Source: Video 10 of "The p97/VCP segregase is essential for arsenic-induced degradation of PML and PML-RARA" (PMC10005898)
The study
The authors work with cultured human U2OS cells and the PML protein, which is found in discrete nuclear structures called PML nuclear bodies. They expose cells to arsenic and test whether p97, an ATPase that can extract ubiquitin-tagged proteins from larger structures, and its cofactors play any part in how PML responds.

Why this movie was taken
It is one of a set comparing siRNAs against p97 or single cofactors with a non-targeting control. Here the cells received siRNA to the cofactor UBXN6 about 2 days before imaging, then 1 µM arsenic. The cells lack their own PML and instead express YFP-tagged PML isoform V; green is YFP-PML. No other marker is shown, so cell and nuclear outlines are not visible. Single panel; widefield fluorescence, deconvolved, shown as a maximum projection of 5 planes 2 µm apart. One frame every 15 min for 9.75 h, at 37°C and 5% CO2. Scale bar (labelled 5) 5 µm. No clock is printed.

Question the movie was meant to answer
In cells treated with UBXN6 siRNA, what happens over time to the number, size and brightness of YFP-PML bodies during arsenic exposure?

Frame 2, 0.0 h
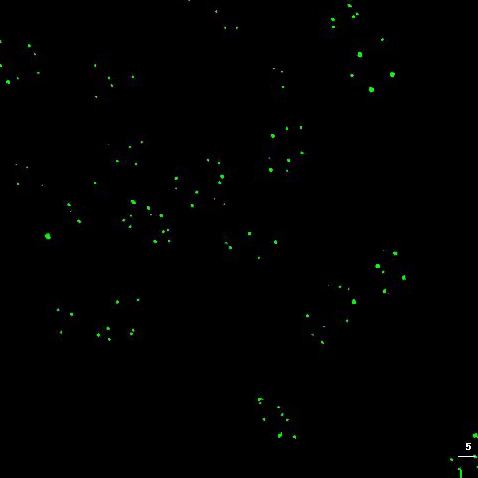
These U2OS nuclei hold their YFP-PML V in discrete nuclear bodies, about 110 across the field. The cells cannot be outlined, but the bodies fall into loose groups, each about the width of a nucleus and containing roughly three to ten bodies. They range from barely resolved dots to a few that are more than a micrometre across. Almost no YFP-PML shows between them, so most of the detectable protein is in the assembled state, though a dim nucleoplasmic pool could lie below the display threshold. With one frame every 15 min, this second frame falls 0.25 h into the 9.75 h recording.

From other work, PML builds these bodies by self-association through its coiled-coil region, and isoform V exchanges so slowly that it may act as a scaffold component (PMC2854101). Arsenic binds PML directly and drives heavy SUMO modification. The SUMO-targeted ligases RNF4 and TOPORS then add ubiquitin, and proteasomes degrade the protein (PMC12002637). Because PML sits in a dense assembly, p97 may be needed to pull ubiquitinated molecules out first, guided by cofactors that choose its substrates.

UBXN6 is one such cofactor, and this movie asks whether bodies still shrink, fade and disappear when it is depleted. If UBXN6 is needed, PML should persist or build up in bodies; if it is dispensable, loss should proceed as in control cells. This frame is the baseline; it does not show how complete the knockdown is.

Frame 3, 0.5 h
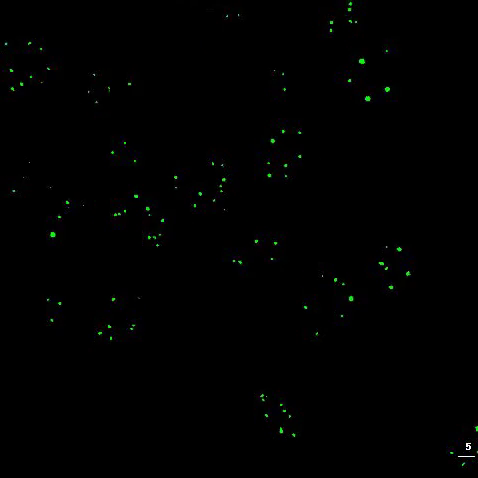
Over one 15-minute step, to 0.5 h of imaging, the PML bodies stay essentially intact: their number and total signal change by no more than about 3%. One nucleus-sized group still holds the same eight bodies in almost the same arrangement, and a neighbouring group keeps all five, including its three largest, at similar size and brightness. Bodies within a group mostly shift together, as expected if whole cells or nuclei are drifting and turning while chromatin holds each body roughly in place. A few of the faintest dots appear or vanish, but they sit near the detection limit, where a small change in focus would do the same.

This early stability does not show that UBXN6 depletion has blocked anything. In other work, isoform V and the other nuclear PML isoforms are visibly modified after 1 h of arsenic (PMC3889398), while extensive loss takes hours. SUMO and ubiquitin could therefore already be accumulating on PML here, because YFP reports only where the protein is, not how it is modified.

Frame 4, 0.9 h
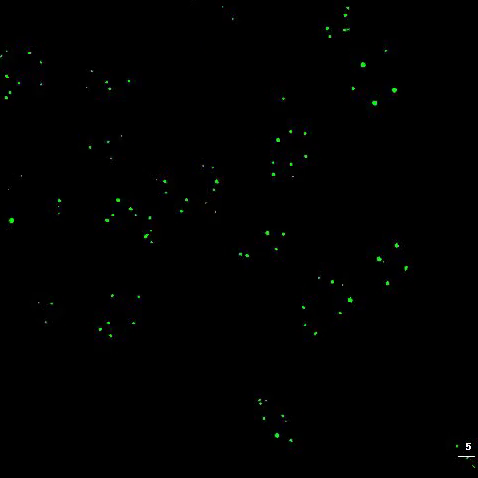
These cells still keep most YFP-PML V in bodies at 0.75 h, but the first small drop is measurable: about 100 bodies remain of nearly 110, and total signal is some 10% lower. Part of that comes from bodies at the field edges, and nuclei that stay fully in view lose only about 7%, so focus could account for much of it. The eight-body group keeps its arrangement, and the group with three large bodies keeps all of them.

Some close neighbours may be joining. One tight trio now reads as two bodies, one larger; two adjacent bodies in the uppermost cluster now touch; and in the right-edge group a close pair has become one main body with a faint dot beside it. In other work, arsenic enlarges PML bodies within the first hour (PMC3445614), so early coalescence is plausible. However, a projection can also superimpose bodies at different depths, so it matters whether these pairs stay joined.

One large body has probably moved about 12 µm, while the small bodies that seemed grouped with it barely shifted; it more likely belongs to a separate, moving cell. With so little loss, UBXN6 dependence remains untested.

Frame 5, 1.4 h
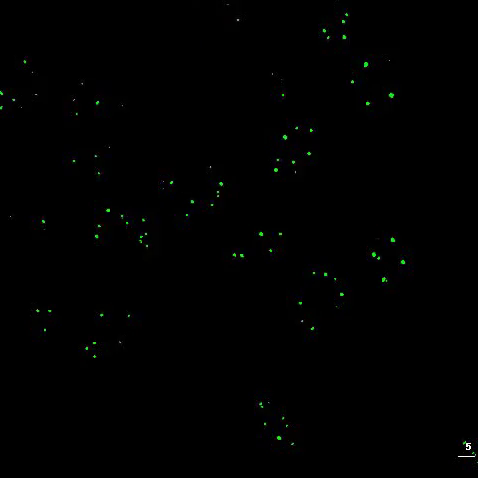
By 1.0 h UBXN6-siRNA cells have begun to lose assembled YFP-PML V. Total signal in bodies away from the field edge is nearly 20% below the 0.25 h level, and nuclei that stay in view have lost about 12%. The change is slight in any one nucleus: the eight-body group remains complete, and a six-body group has travelled about 7 µm with its pattern intact, though one member is fainter. In the group with three large bodies, one now looks smaller, but a lone change could be rotation or focus. No group enlarges or brightens as a whole.

The possible fusions I noted now diverge. One touching pair has become a single compact body, consistent with coalescence. A body with a faint neighbour again resolves into two, and an elongated body elsewhere now appears as separate dots. Close contact or overlap in projection explains these better than lasting fusion, so arsenic-driven coalescence is not a general trend.

The large mobile body is gone, but it lay near the field edge and probably left with its cell. The early decline suggests that PML removal can start without much delay, though focus drift is still a possible contributor at this size of change.

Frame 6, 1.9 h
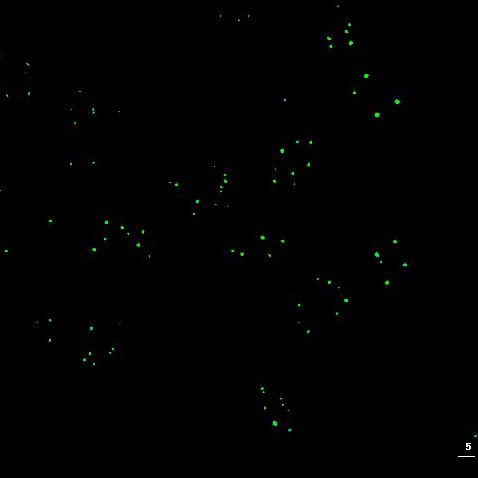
The decline in assembled YFP-PML V continues at 1.25 h in these UBXN6-siRNA cells: about 90 bodies remain of nearly 110, and signal away from the field edge has fallen by over 20% in an hour. It is a population trend more than an event in any one nucleus. The eight-body group still has eight, though two neighbouring members on one side look smaller or fainter. Elsewhere, a body that was smaller than its two large neighbours at 1.0 h now matches them. Such opposite changes fit rotation and focus, which add noise to the slow downward drift of the whole field. No nucleus shows arsenic-driven growth.

Contacts between bodies also remain changeable. In one cluster, a set of close dots now reads as one larger body, while in another nucleus-sized group a single body has become a touching pair. Some merging is possible, but bodies meeting, parting or overlapping in projection would look the same.

Most PML is still held by the scaffold while some is probably already being ubiquitinated and removed. A steady decline this early argues against a complete block, but whether UBXN6 changes its rate needs the control.

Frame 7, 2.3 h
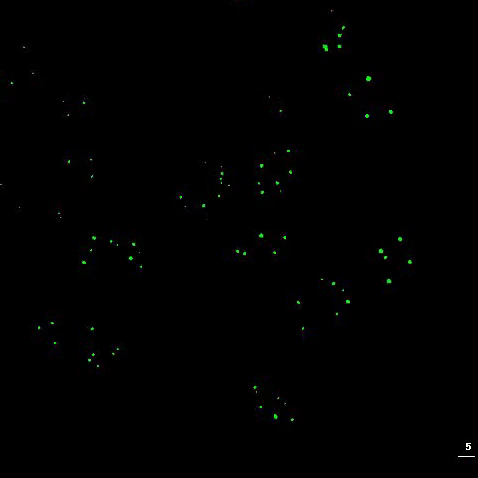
At 1.5 h these UBXN6-siRNA cells lose a little more YFP-PML V: about 85 bodies remain, and signal away from the field edge is about a quarter below the 0.25 h level. Individual nuclei do not all follow. The eight-body group has moved about 6 µm yet keeps all eight; one member has faded while another, which was dim at 1.25 h, has recovered, so at least part of that earlier dimming was focus or rotation. The five-body group just below it is complete and no dimmer than at the start. Among the three large bodies I have been following, two look smaller and one is as large or larger; their spacing has changed too, so the nucleus may have turned, or they may lie in more than one nucleus.

The best new candidate for coalescence is a pair of separate bodies in the uppermost cluster, now a single two-lobed body. Earlier contacts reopened, so this one has to persist to count. A small trio near the field edge has probably left with its cell.

SUMO and ubiquitin loading remain invisible here. The slow loss suggests that extraction is under way in some nuclei despite UBXN6 siRNA, but it cannot be compared with normal extraction from this movie alone.

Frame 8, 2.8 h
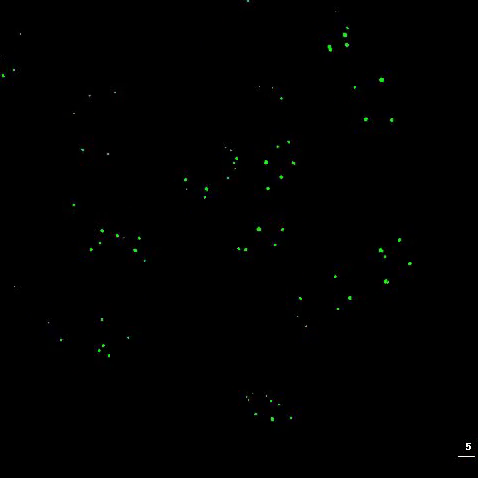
In several UBXN6-siRNA nuclei, small PML bodies drop out of view between 1.5 and 1.75 h while the larger ones persist, taking the field from about 85 bodies to just under 80. The eight-body group now shows six: two of its smaller members are gone, yet the one that had faded is clear again. A five-body nucleus-sized group is down to three, also missing small members, and a small pair elsewhere now reads as a single dot.

This fits the slow fall in assembled PML already under way, with the smallest bodies reaching the detection limit first; absorption into larger neighbours would look similar. Focus explains some individual cases, because a dim dot in a central cluster has brightened and the lowest group has gained small dots. The number of large bodies does not change in this step, and two other five-body groups remain complete.

The two-lobed body in the uppermost cluster has stayed joined, which strengthens the case for coalescence there. Individual missing dots may still return, so the trend across nuclei is better evidence of removal than any one of them.

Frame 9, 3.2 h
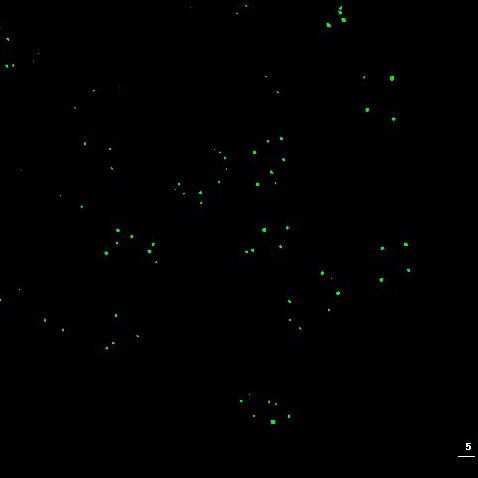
At 2.0 h UBXN6-siRNA cells have lost about 30% of the assembled YFP-PML V signal in the nuclei that can be followed, although the number of bodies holds near 80 in this step. The loss is uneven: central and lower-left groups are down by roughly half, while the eight-body group is only slightly dimmer and the five-body group below it has not declined. Larger bodies are now affected too, with about 15 of the original 20 bright ones left.

Single bodies still flicker. The eight-body group regains a dim member, making seven, while its largest body looks smaller, and in another nucleus two barely visible dots have brightened. The right-edge five-body group loses the small member beside a larger one, but that neighbour has not grown; focus or overlap is as likely as removal there. A tight trio reads as two.

The two-lobed body in the uppermost cluster is now compact, even as its cell moved about 7 µm, making it the strongest candidate for coalescence. Bodies neither enlarge nor brighten as a set, so this looks like gradual PML clearance, not a block to it. Whether the rate is normal cannot be read from this movie alone.

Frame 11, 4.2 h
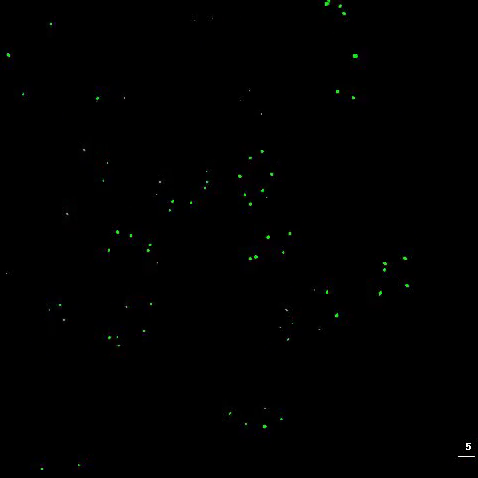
By 2.5 h UBXN6-siRNA cells have lost close to half of their assembled YFP-PML V signal, and fewer than 80 of about 110 bodies remain. Bodies have become weaker as well as fewer, with the average body about a quarter dimmer than at the start, so the loss is not only the disappearance of dots near the detection limit.

Individual groups still show reversible changes. The eight-body group is back to eight: one member almost vanished at 2.25 h, then recovered. Beside a larger body in the right-edge group, the small member is also visible again, so focus, rotation or overlap explains that absence. Other losses are more consistent: the lowest group falls to five, and a mobile group that has moved roughly 10 µm loses its faint member. A lower-left group gains small dots.

The coalescence candidate in the uppermost cluster is becoming uninformative as its cell reaches the field edge. In a matching movie, arsenic-treated cells with non-targeting siRNA have fallen to a similar fraction of their bodies by 2.5 h, while cells with p97 siRNA have lost almost no signal. UBXN6 depletion therefore does not visibly reproduce the block seen without p97.

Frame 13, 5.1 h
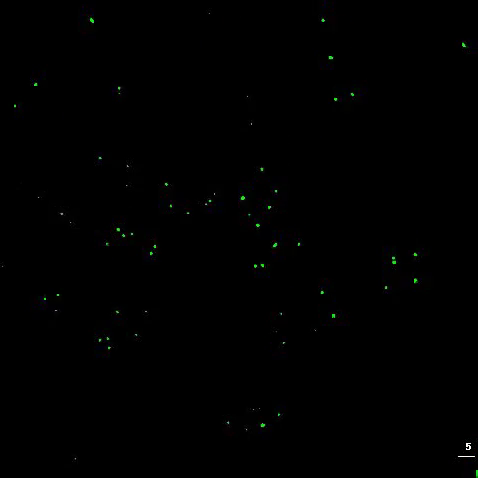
PML loss in UBXN6-siRNA cells now reaches nuclei that had been spared, with individual bodies fading stepwise by 3.0 h. In the eight-body group, one previously clear member shrinks by 2.75 h and is then gone, and a dim member also disappears, leaving six. In the five-body group just below it, a clear member does the same, leaving four. Across the field just under 70 bodies remain, with about half of the starting signal and half of the bright bodies.

This gradual fading fits PML removal better than one-frame dropouts do, but absorption is possible in these two nuclei: a remaining body in each looks larger or elongated. Dots nearly gone before have returned, so these single absences must last to count; the decline of the population does not depend on them.

Other nuclei differ. The right-edge group still shows five, although its total signal is lower than at the start, and a lower-left six-body group dims on one side while brightening on the other, as rotation or focus would produce. With no general enlargement or brightening, arsenic-driven accumulation is not evident. Clearance is steady across the field but uneven between nuclei, perhaps because they differ in PML load, in ligase activity or in knockdown.

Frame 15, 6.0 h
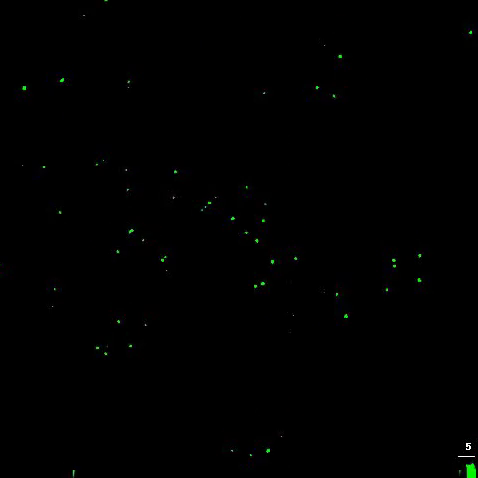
UBXN6-siRNA cells are down to about 60 YFP-PML V bodies at 3.5 h, and less than half of the starting signal remains. Its members keep changing in the former eight-body group: it showed five bodies at 3.25 h and six now, because a dim member has returned while others stay unseen. Its total signal is nonetheless about 40% below the start. The group below it shows four, with close to its original signal, and its elongated survivor is compact again. Neither has gained a larger body to account for the missing ones, so disassembly or degradation looks likelier than absorption.

Two further losses are gradual: three already dim bodies below the centre fade to one or two traces, and one member of the lower-left six-body group weakens almost to nothing while a neighbour brightens. Focus could contribute to both.

Elsewhere, two neighbouring bodies approach and become one two-lobed body, a new but unproven coalescence candidate. The right-edge group remains complete but dimmer. The expanding signal in the bottom corner lacks body-like form and is not evidence of PML accumulation.

A continuous loss of this size rules out a complete block of PML removal in these cells.

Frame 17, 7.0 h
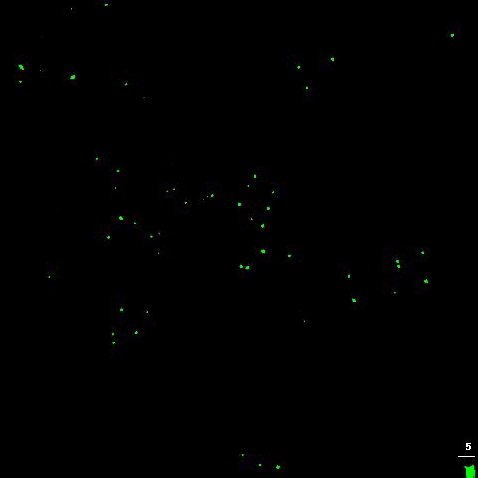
UBXN6-siRNA cells keep losing assembled YFP-PML V at 4.0 h, with about 55 bodies left and roughly 40% of the starting signal. Bright bodies are now down to 8 of 20, so the larger assemblies are being eroded as well as the small ones. The lower-left six-body group shows five, and the traces below the centre are down to one.

Not every disappearance is removal. Near the left edge, a distinct body fades to a trace with little movement over two frames, which is as likely to be a change in depth as degradation, and a neighbour fades where its cell may be leaving the field. The former eight-body group is back to seven. The group below it still has four, and the right-edge group keeps five, one smaller. The two-lobed coalescence candidate has become compact and stayed single, strengthening that case, whereas another close pair merges and separates again.

The pattern fits slow extraction and degradation that proceed molecule by molecule from each body, so that large bodies outlast small ones simply because they hold more PML. UBXN6 depletion has not produced any visible accumulation.

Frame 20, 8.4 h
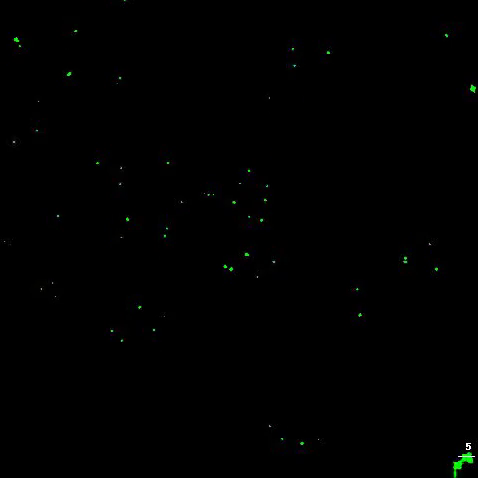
PML loss now reaches clear, mid-sized bodies in several UBXN6-siRNA nuclei between 4.0 and 4.75 h. In a left-centre nucleus-sized group, a clear body weakens step by step to a trace and a smaller one vanishes, while the large member stays bright. The right-edge group, which still showed five, loses one small body after gradual dimming, and a second body fades over the same hour. No neighbour visibly grows to match, so PML is more likely being released or degraded than absorbed. The number of bodies stays near 55 to 60, but they are weaker: only about five bright ones remain of 20, and signal is about 35% of the start.

The loss remains uneven. The former eight-body group holds seven throughout, and in the group below it the three largest bodies persist although a fourth dims and a faint fifth reappears. The left-edge body that had faded to a trace is clear again, and one lower-left body nearly disappears and then recovers, so depth changes still mimic loss in single bodies.

Ubiquitinated PML can probably still be extracted with UBXN6 depleted, although incomplete knockdown cannot be excluded.

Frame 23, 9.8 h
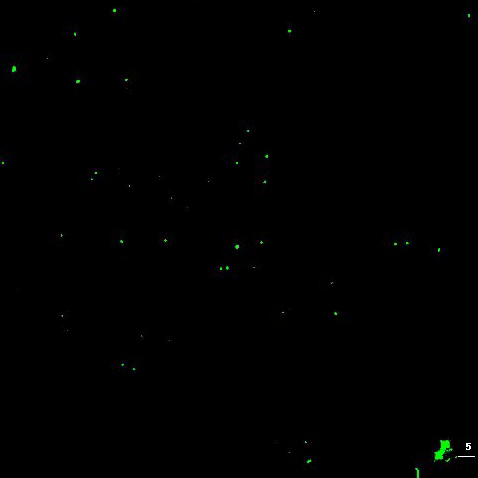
By 5.5 h UBXN6-siRNA cells have fewer than 50 YFP-PML V bodies, and the nuclei that can be followed keep only about a quarter of their starting signal. In the nucleus-sized group left of centre, a clear body shrinks, dims and ends as a trace, and its small neighbours fade alongside it. The lower-left group loses its brightest member to a faint dot, and the right-edge group loses another body. The former eight-body group drops stepwise from seven to five; one of its larger members nearly fades, then partly recovers, so focus or rotation still contributes.

Few survivors grow, making absorption an unlikely main cause. Photobleaching is also unlikely: in a matching movie, untreated cells imaged at the same interval lose no signal. Ubiquitination, extraction and proteasomal degradation probably account for the decline.

The group below centre is the exception, with five bodies and nearly its original signal. Comparison supports the biology: by 5.5 h, arsenic-treated cells with non-targeting siRNA keep about 48% of their bodies and these cells 46%, whereas cells with p97 siRNA keep 75%, with most of their signal. UBXN6 is therefore probably dispensable for PML removal, unless residual protein suffices; one field per condition cannot exclude a small effect.

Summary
PML is both the scaffold of these nuclear bodies and arsenic's target. From other work, arsenic drives SUMO modification of PML, RNF4 and TOPORS add ubiquitin, and p97 extracts PML before proteasomal degradation (PMC12002637). YFP reports only where PML is.

At one frame every 15 min, the notes cover 0.25 to 5.5 h; the recording runs to 9.75 h. In these UBXN6-siRNA cells, about 110 bodies at 0.25 h become about 80 at 2.0 h, 60 at 3.5 h, 48 at 5.5 h and 20 at 9.75 h. Signal falls sooner than number: it drops from the first hour, reaches half of the first-frame level by about 2.5 h and ends near 10%. Large bodies weaken too, from 20 bright ones to 3 by 5.5 h. Rotation, focus and cell exit make single bodies flicker, but nuclei that stay in view show the same decline. Few neighbours grow to match, so removal is likelier than absorption.

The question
After UBXN6 siRNA, YFP-PML bodies become fewer, smaller and dimmer throughout arsenic exposure, with no general enlargement or brightening. The 0.25, 2.0, 3.5 and 5.5 h frames show this best, and the last frames complete it.

Sibling movies give the comparison, as fractions of each first frame. At 9.75 h, UBXN6-siRNA cells keep 17% of their bodies and non-targeting control cells 25%; signal is about 12% and 18%. With p97 siRNA they keep 58% and 79%, and bodies brighten on average. UFD1 and NPL4 siRNA give intermediate loss, with about half the signal left. Untreated cells keep all of theirs, so bleaching is not the cause. UBXN6 is therefore probably not needed for arsenic-induced PML removal, unlike p97 and probably UFD1–NPL4. Limits are one field per condition, unknown knockdown, and smaller, dimmer starting bodies here, which reach the detection limit sooner; the slightly faster loss should not be read as an effect of UBXN6.

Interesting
1. Nuclei differ in PML loss. By 5.5 h the group below centre keeps over 90% of its signal, the former eight-body group about a third, and two groups left of centre about a fifth or less. SUMO or ligase activity, cell-cycle stage or knockdown may vary. Confidence is moderate, because focus contributes. Track nuclei in full z-stacks with a DNA marker, then stain for UBXN6 and RNF4.

2. Two neighbouring bodies in the group below centre stay about 2 to 3 µm apart for some 7 h without lasting fusion, although the cell moves; both vanish within one frame at about 7.75 h, too abruptly for the gradual loss seen elsewhere, so the cell may have left focus. A few other pairs do merge and stay single. Chromatin may hold this pair apart, or isoform V, which exchanges slowly (PMC2854101), may form stiff scaffolds. I am fairly sure of the pairing, unsure of the cause. Photobleaching recovery and a labelled chromatin locus would help.

3. No diffuse YFP-PML becomes visible as bodies vanish. Extraction may be closely coupled to degradation, or the released pool may lie below the display threshold. Confidence is low. Measure raw nucleoplasmic intensity with and without a proteasome inhibitor.

4. UBXN6 (UBXD1) is linked in other work to mitochondrial and lysosomal clearance with p97 (PMC10716044). That would fit a cofactor with little part in nuclear PML extraction, but it is a guess here; the test is a knockout with p97 and UFD1–NPL4 recruitment scored at PML bodies.

